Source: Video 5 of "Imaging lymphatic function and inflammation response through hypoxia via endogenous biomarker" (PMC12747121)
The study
The authows image living mice given 5-aminolevulinic acid (5-ALA), which raises endogenous protoporphyrin IX (PpIX). Oxygen quenches PpIX delayed fluorescence, so they test it as a whole-body optical readout of low oxygen in lymphatics, wounds and tumours.

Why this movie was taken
It covers the tumour case. An athymic nude mouse carries an AsPC1 human pancreatic adenocarcinoma xenograft in the flank of the right leg; tumour-bearing mice were imaged under isoflurane. Ten labelled panels play together. Columns, left to right: 1, 3, 9, 12 and 24 h after 5-ALA. Top row, (a)-(e): prompt fluorescence (PF, red), reporting PpIX amount. Bottom row, (f)-(j): delayed fluorescence (DF, the hypoxia channel) in colour over a white-light image; no colour bar is shown, so the colour order (probably blue low, red high) is unconfirmed. Each panel is a separate real-time session. The system recorded at about 20 fps over a 6 x 6 cm field; sessions are described as 10-15 min. Playback speed and panel scale are not given, and many file frames are repeats.

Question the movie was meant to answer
Where do the PF and DF signals appear in a tumour-bearing mouse, do they change during a recording, and do they differ between times after 5-ALA?

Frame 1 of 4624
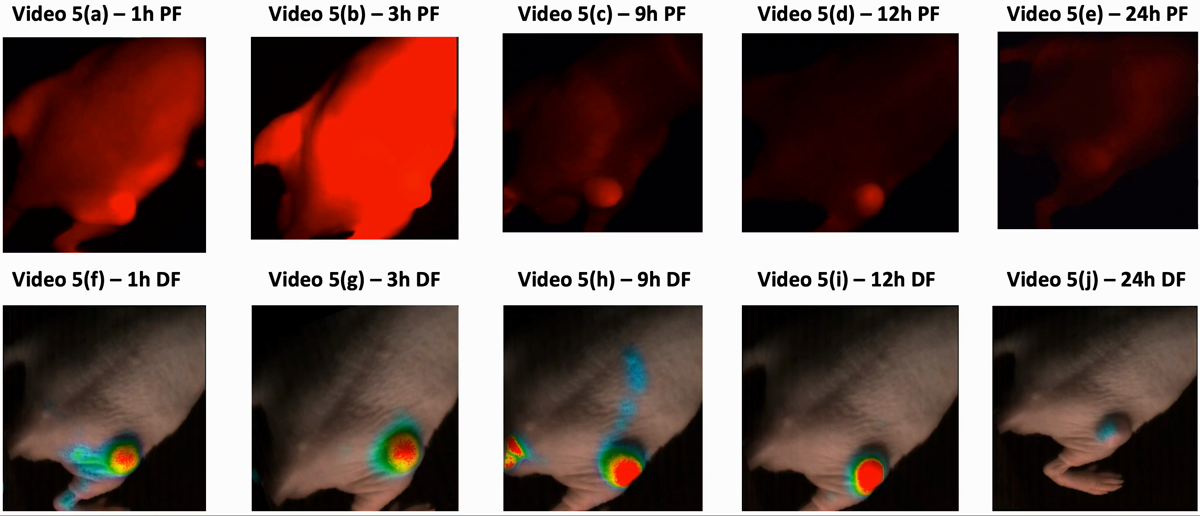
The mouse's cells are turning administered 5-ALA into PpIX, the last heme precursor, and the AsPC1 xenograft on its leg appears to be where that PpIX meets too little oxygen. 5-ALA bypasses the regulated first step of heme synthesis, so PpIX builds up in mitochondria until ferrochelatase adds iron or the pigment is cleared. Oxygen normally quenches PpIX's long-lived triplet state; where it is scarce, delayed fluorescence (DF) survives. DF also scales with how much PpIX is present, so it has to be read against prompt fluorescence (PF).

At 3 h, the whole flank is filled with PF, yet DF is confined to the tumour and its rim. Low oxygen would explain that, but PF is apparently saturated, so a much higher PpIX level in the tumour cannot be excluded. By 9 and 12 h, PF has faded in most normal skin but persists in the tumour, probably through slower conversion or clearance, and tumour DF stays strong. At 24 h both are weak; PpIX loss could explain this without reoxygenation.

At 1 h, DF also reaches a spot beside the tumour and the leg. At 9 h a broken track runs from the tumour up the flank. It appears to follow a band holding about twice the PF of nearby skin, so extra PpIX, low oxygen or a draining lymphatic could each contribute. A separate strong focus, also with raised PF, lies at the rear end of the body, probably the tail base, where tumour-free mice in the same study show DF too.

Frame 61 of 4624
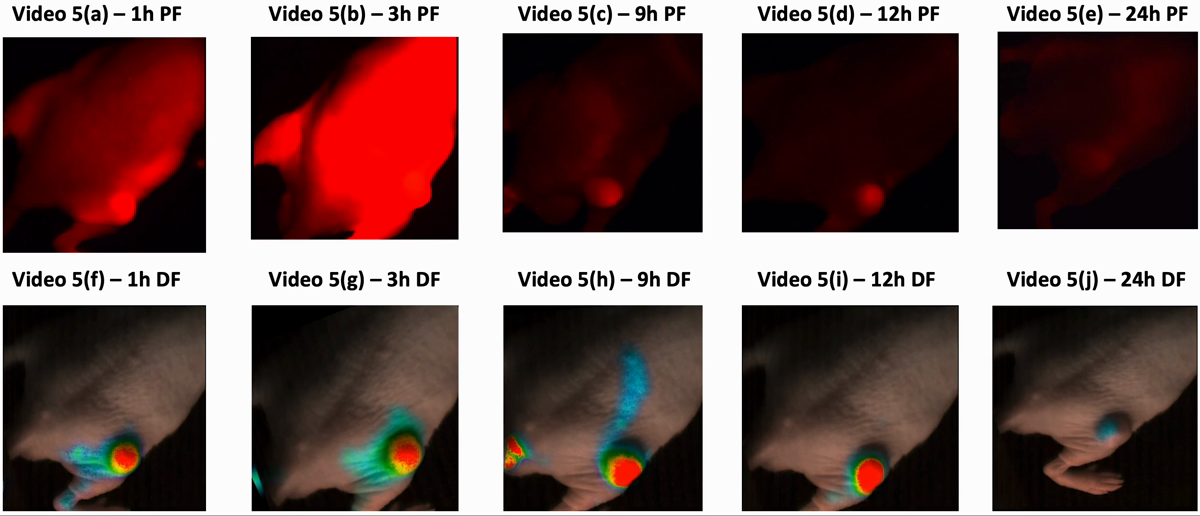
Tissue around the 3 h tumour is probably losing oxygen, so PpIX already there escapes quenching and DF now spreads beyond the xenograft. Having been confined to the tumour and its rim, DF now reaches the adjoining flank and upper leg, and a faint patch appears at the body's far edge. So few frames cannot show whether this will last. PpIX synthesis takes hours, so new pigment is an unlikely cause; a dip in perfusion or breathing under isoflurane is a plausible one. The saturated 3 h PF cannot exclude a small PpIX change, and its altered tone is probably video encoding.

At 9 h, the track up the flank becomes stronger and nearly continuous, so its earlier gaps were probably weak signal rather than breaks in the structure. It brightens along its length with no visible moving front, which gives no evidence of lymph transport. Because these are separate sessions, their shared timing has no biological meaning, and a display step could contribute. The 1, 12 and 24 h patterns stay largely stable.

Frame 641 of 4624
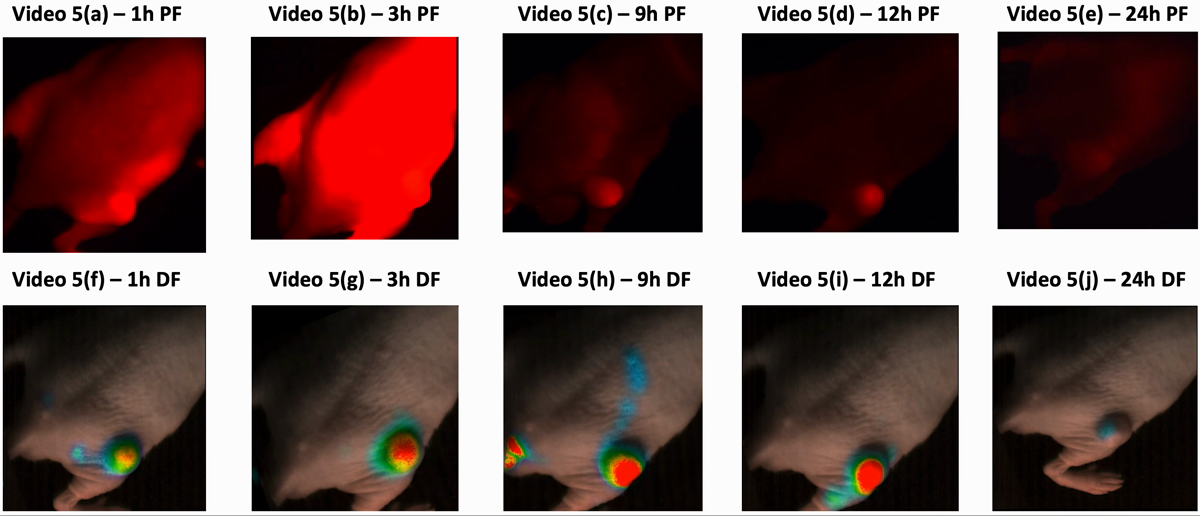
Flank tissue in the 9 h mouse probably loses oxygen progressively, and the movie then replays that loss. DF widens from the track into a patch across the flank, from about 7% to 33% of the panel, drops within one display update to its opening pattern, and repeats the same course over about 310 file frames. Living vessels would hardly restore a pattern so exactly, so the drop is a clip restart, not reoxygenation. A patch this wide weakens the lymphatic reading. The PF-rich band crosses the display first and PF-poor skin last or never, so the track may lead because it holds more PpIX; PF does not rise as the patch grows, so added pigment does not explain the growth itself.

At 3 h, the surrounding DF retreats, then the core briefly strengthens and fades to a weak remnant. Transient reoxygenation, as in cycling hypoxia known from other tumours, fits; so does photobleaching, which weakens PpIX DF under continuous illumination in mice (PMC11774257). The core's abrupt return repeats the opening frame, so it shows no recovery. At 1 h, core and leg DF weaken and partly recover before a similar reset. At 12 h, leg DF builds up, then resets while the core holds. At 24 h, DF covers only part of the tumour, and its area swells and shrinks two- to threefold.

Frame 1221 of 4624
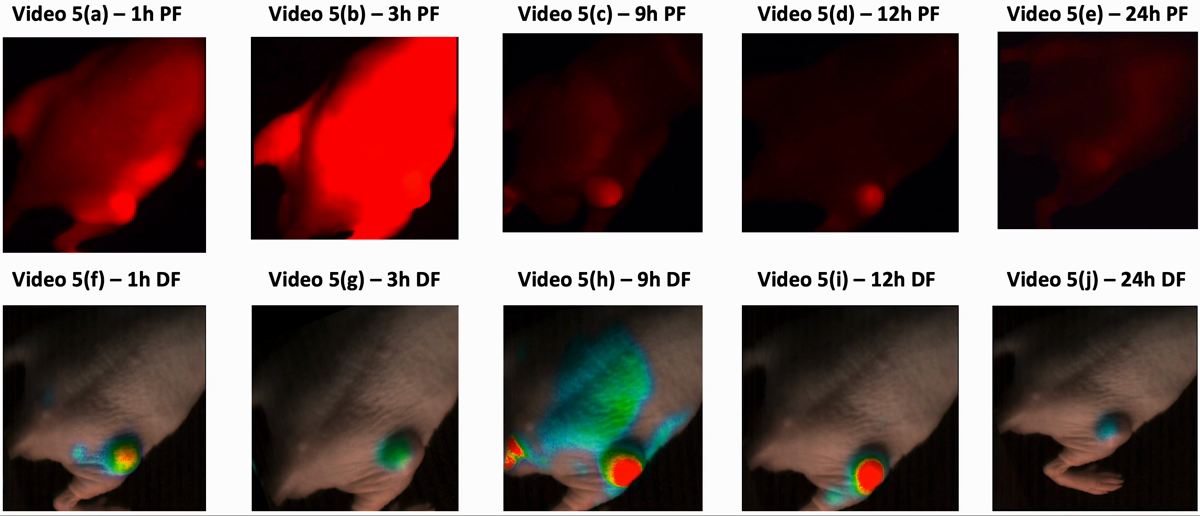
Flank tissue in the 9 h mouse probably loses oxygen gradually over a wide region; nothing here shows it regaining oxygen, because each abrupt drop returns to the opening pattern and is a clip restart. From the narrow track, DF broadens across most of the flank, resets to the track, then refills. At its widest it also appears on the tumour's other side, along the body edge, where PF is locally raised as well, so the shortage is regional while its visible outline partly follows PpIX. PF shows no matching swing. Slowing respiration or perfusion could act this way: in other nude mice, breathing excess CO2 raises PpIX DF while PF hardly changes (PMC9549807).

At 3 h, DF first spreads from a strong tumour core into the flank. The spread then contracts, the core brightens briefly, and both fade to a weak remnant that persists; more oxygen or less PpIX could do this, and saturated PF cannot decide. At 1 h, wide leg and flank DF withdraws toward the tumour after each reset, then the core itself dims and partly recovers. The 12 h leg signal builds and resets repeatedly while its core holds. At 24 h, tumour DF again swells and shrinks but stays weak.

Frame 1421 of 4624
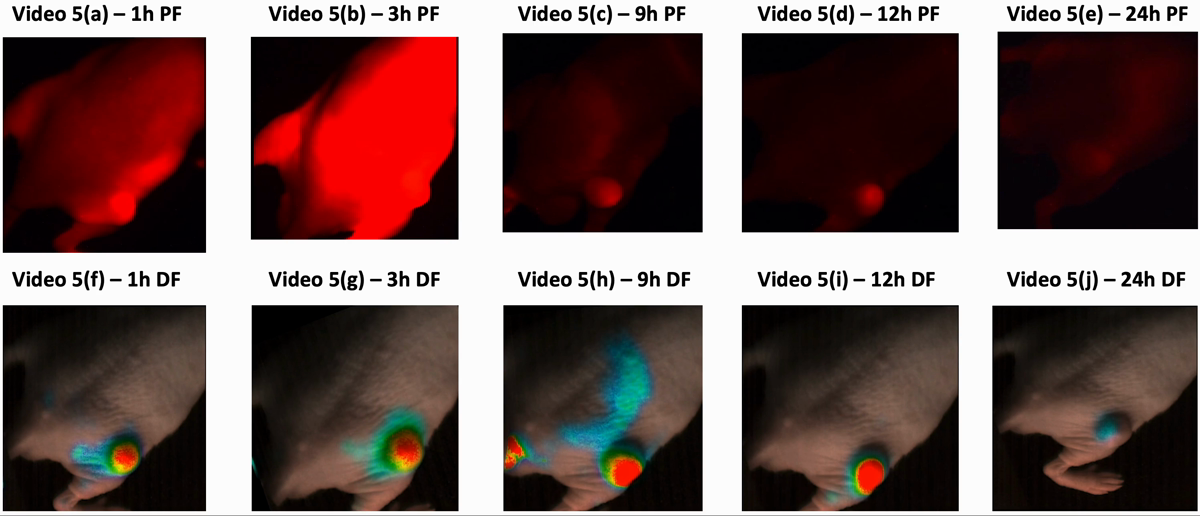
Flank tissue in the 9 h mouse again appears to lose oxygen progressively: after DF resets to the narrow track, it widens and extends across the lower flank toward the strong focus at the tail-base end of the body. PF stays steady, so a rising PpIX supply does not explain the spread. The filling is gradual and regional, with no front moving along a vessel, which fits slowly failing perfusion or breathing better than lymph flow. It is the same sequence as before and adds no new episode.

At 3 h, the strong tumour core returns in one step to its opening state, another clip restart. DF then spreads into the flank, with a patch at the far body edge, before the flank spread contracts and the edge patch weakens without disappearing. Surrounding tissue therefore changes while the core stays strong.

At 1 h, a reset is followed by DF over the leg and lower flank, which contracts toward the tumour. At 12 h, leg DF strengthens, then vanishes in one step to its opening pattern, so its loss is a restart and gives no evidence of leg reoxygenation. The core holds. At 24 h, tumour DF shrinks to about a third of its area and regrows.

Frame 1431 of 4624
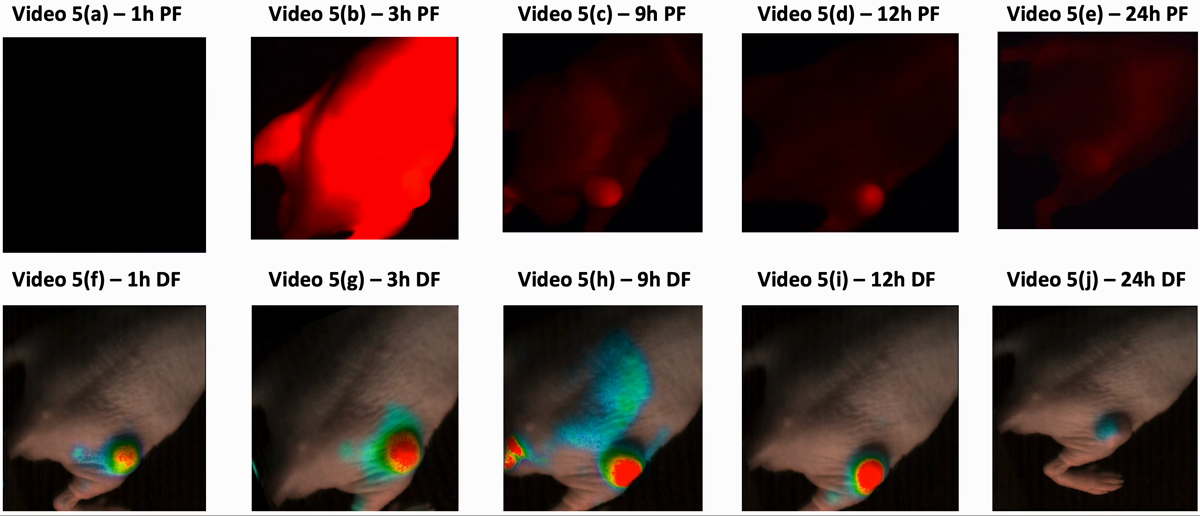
The 9 h flank appears to become still less oxygenated: DF widens from the curved band into a broad patch and reappears along the body edge on the tumour's other side. PF there stays steady, so PpIX already in the tissue is probably being quenched less. At 3 h, the tumour core strengthens and DF reaches slightly further into the adjoining flank, while the weak far-edge patch persists, which fits a shortage extending beyond the xenograft. The 12 h pattern holds and 24 h changes little.

The 1 h animal has not lost its PpIX, although its PF panel goes completely black. DF comes from the same pigment and persists in the tumour and leg, although the tumour core weakens, and tissue cannot clear PpIX everywhere at once, so this is a recording or playback gap. Because PF dropped out without its DF partner, and the DF clips loop while PF does not loop with them, the paired panels are not aligned in time; frame-by-frame PF–DF comparisons should be read cautiously, though PF's overall steadiness at 9 h still counts.

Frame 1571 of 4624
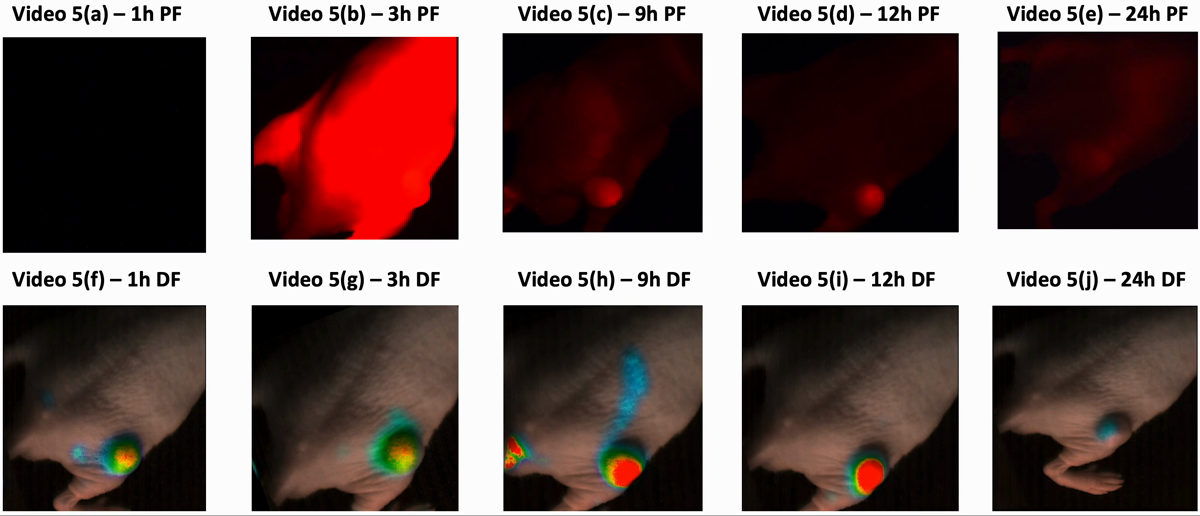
Flank tissue in the 9 h mouse probably becomes still less oxygenated within the recording: DF fills most of the flank and strengthens along the tumour's other side, then its growth levels off, as if oxygen supply and consumption were nearing a new balance. It then falls in one step to the narrow track while the tumour core and the tail-base focus stay strong and PF is steady. Because the track is the opening pattern again, the drop is a clip restart rather than reperfusion. Leg DF at 12 h builds up and resets to its own opening pattern at about the same moment, but the two clips have different lengths, so that timing is coincidence.

The 3 h tumour core weakens more gradually after the flank spread has gone; its far-edge patch dims but persists. Partial reoxygenation or photobleaching would fit, and saturated PF cannot separate them. At 1 h, tumour DF falls sharply, taking the spot beside it down too, then core, spot and a faint flank patch rise together before dipping. PpIX synthesis is too slow for such a recovery, but with PF still black, pigment and oxygen cannot be separated there. At 24 h, tumour DF shrinks to about a third and partly regrows.

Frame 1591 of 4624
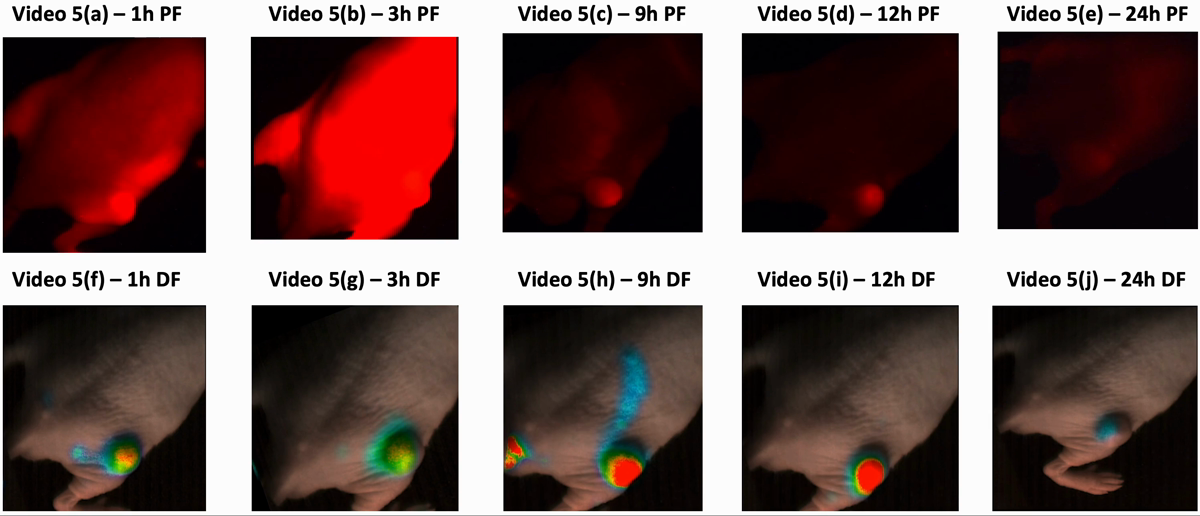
The 1 h mouse kept its PpIX throughout: PF returns all at once across the tumour, flank and leg, while DF in the same animal stays essentially unchanged. Cells cannot rebuild the pigment that fast, so the blackout was a recording or playback gap, as suspected.

With PF back, pigment and oxygen can be compared again at 1 h. PpIX is already widespread, strongest in the xenograft and in a band of tissue beside it along the body edge. That band gives no visible DF, whereas the upper leg, with no stronger PF, does. The band is therefore probably well oxygenated and the tumour and part of the leg less so, although a DF display threshold and imperfect pairing of the clips limit the comparison.

At 3 h, the tumour core's DF keeps weakening, which fits continued partial reoxygenation, though saturated PF cannot rule out some pigment loss. The 9, 12 and 24 h patterns hold.

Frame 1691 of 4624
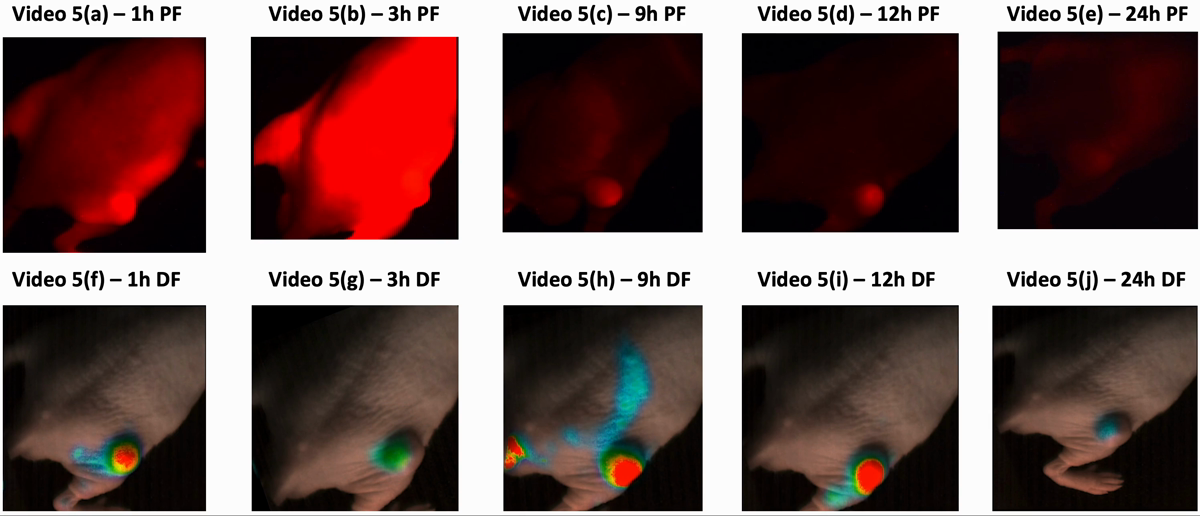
Oxygen in the 1 h mouse appears to recover first in normal tissue and last near the xenograft. DF appears in one step across the upper leg and lower flank, with faint patches further up the body and a stronger tumour core. This is the clip's opening state again, so the onset is a restart. DF then withdraws in order: flank first, then the leg, leaving a discrete spot beside the tumour and the core. Those last two hold out together. PF holds steady, so neither pigment loss nor photobleaching readily explains the retreat. Returning perfusion or breathing would restore well-vascularised tissue before a poorly supplied tumour, though a display threshold would also remove the weakest signal first.

The lasting spot could be more than skin: it lies roughly where tracer marks a hind-limb node in a tumour-free mouse of the same study, and the study's legend describes sentinel-node hypoxia as best seen at 1 h. Nothing here identifies it as a node.

At 3 h, the tumour core fades to a weak remnant and levels off, from reoxygenation or pigment loss. The 9 h track slowly widens again along its PF-rich band and nearly joins the tail-base focus, while 12 h leg DF returns, suggesting less oxygen in both. At 24 h little changes.

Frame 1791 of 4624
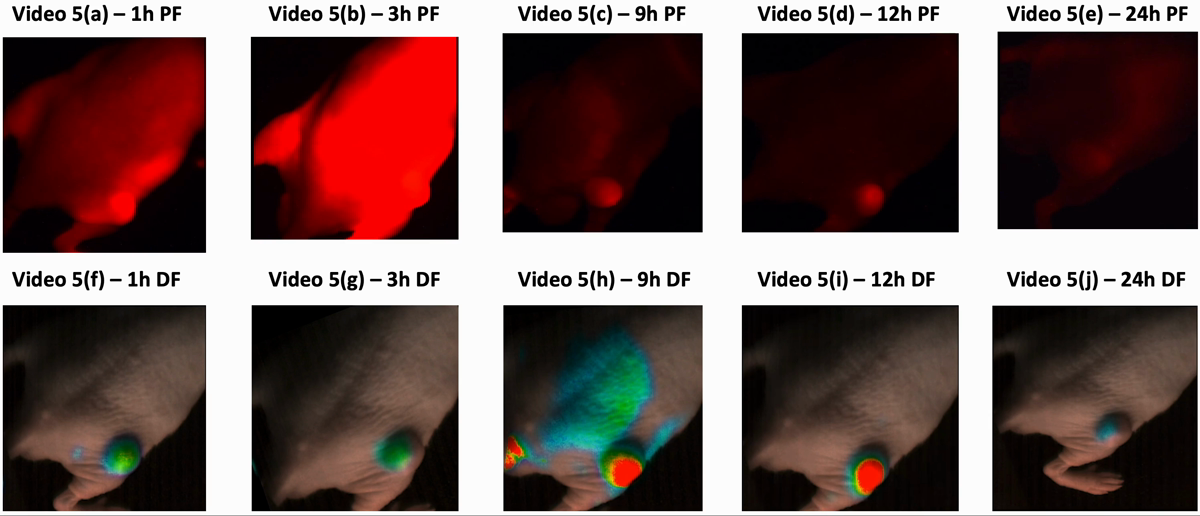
The 9 h flank probably loses oxygen again over a wide region: DF grows from the curved track into a broad patch, strongest near the former track, and reappears along the body edge beyond the tumour. PF at 9 h goes black partway through, almost certainly another recording gap, but it looks the same before and after. Extra PpIX therefore does not explain the growth of DF, although the steady PF-rich band still favours where it shows first.

In the 1 h xenograft, oxygen now seems to reach the core as well. After holding steady, core DF drops to a moderate level while the spot beside it, the last of the leg-side signal, nearly disappears, and PF is unchanged. Core and spot decline together, so the "tumour last" order holds for flank and leg but not for this spot.

At 12 h, leg DF builds, then returns in one step to its opening pattern while the core holds. That loss is a clip restart and says nothing about reoxygenation; only the build-up is usable. The 3 h remnant holds. At 24 h, tumour DF shrinks to about a third and regrows, under faint but steady PF.

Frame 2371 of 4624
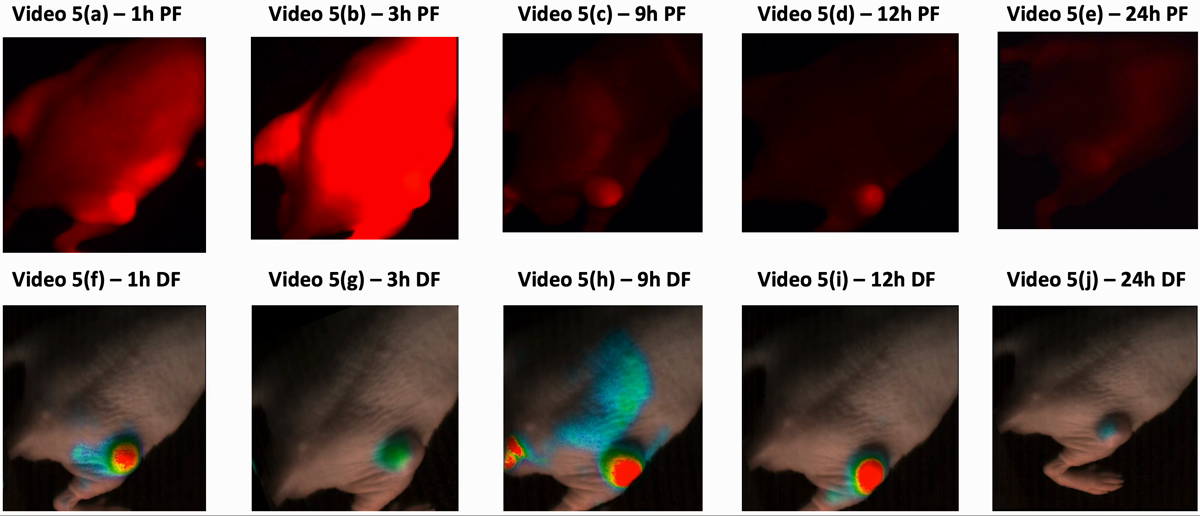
Oxygen in the 9 h flank probably falls slowly over a wide region, but the movie is showing the same episode more than once. DF resets to the track, fills the flank, resets again and is widening. The intermediate shape recurs almost exactly, down to a small islet between the track and the tail-base focus. The 3 h xenograft also repeats its earlier course: its core returns in one step, DF spreads into the flank with the far-edge patch, the spread retreats, and the core then fades to the weak remnant. Living vessels seldom reproduce a pattern so closely, so these returns should not be counted as independent hypoxic cycles. The changes within one pass can still be real, and 9 h PF shows no matching rise; it drifts slightly down.

At 1 h, each pass opens with the widest leg and flank DF and the strongest core. Leg and flank then withdraw, the core drops out, and core, neighbouring spot and a faint flank patch recover together to a lower level. This in-step recovery suggests a shared cause such as perfusion or breathing; the larger rises are restarts. At 12 h, leg DF builds and resets while the core holds. At 24 h, tumour DF swells and shrinks two- to threefold and repeats too.

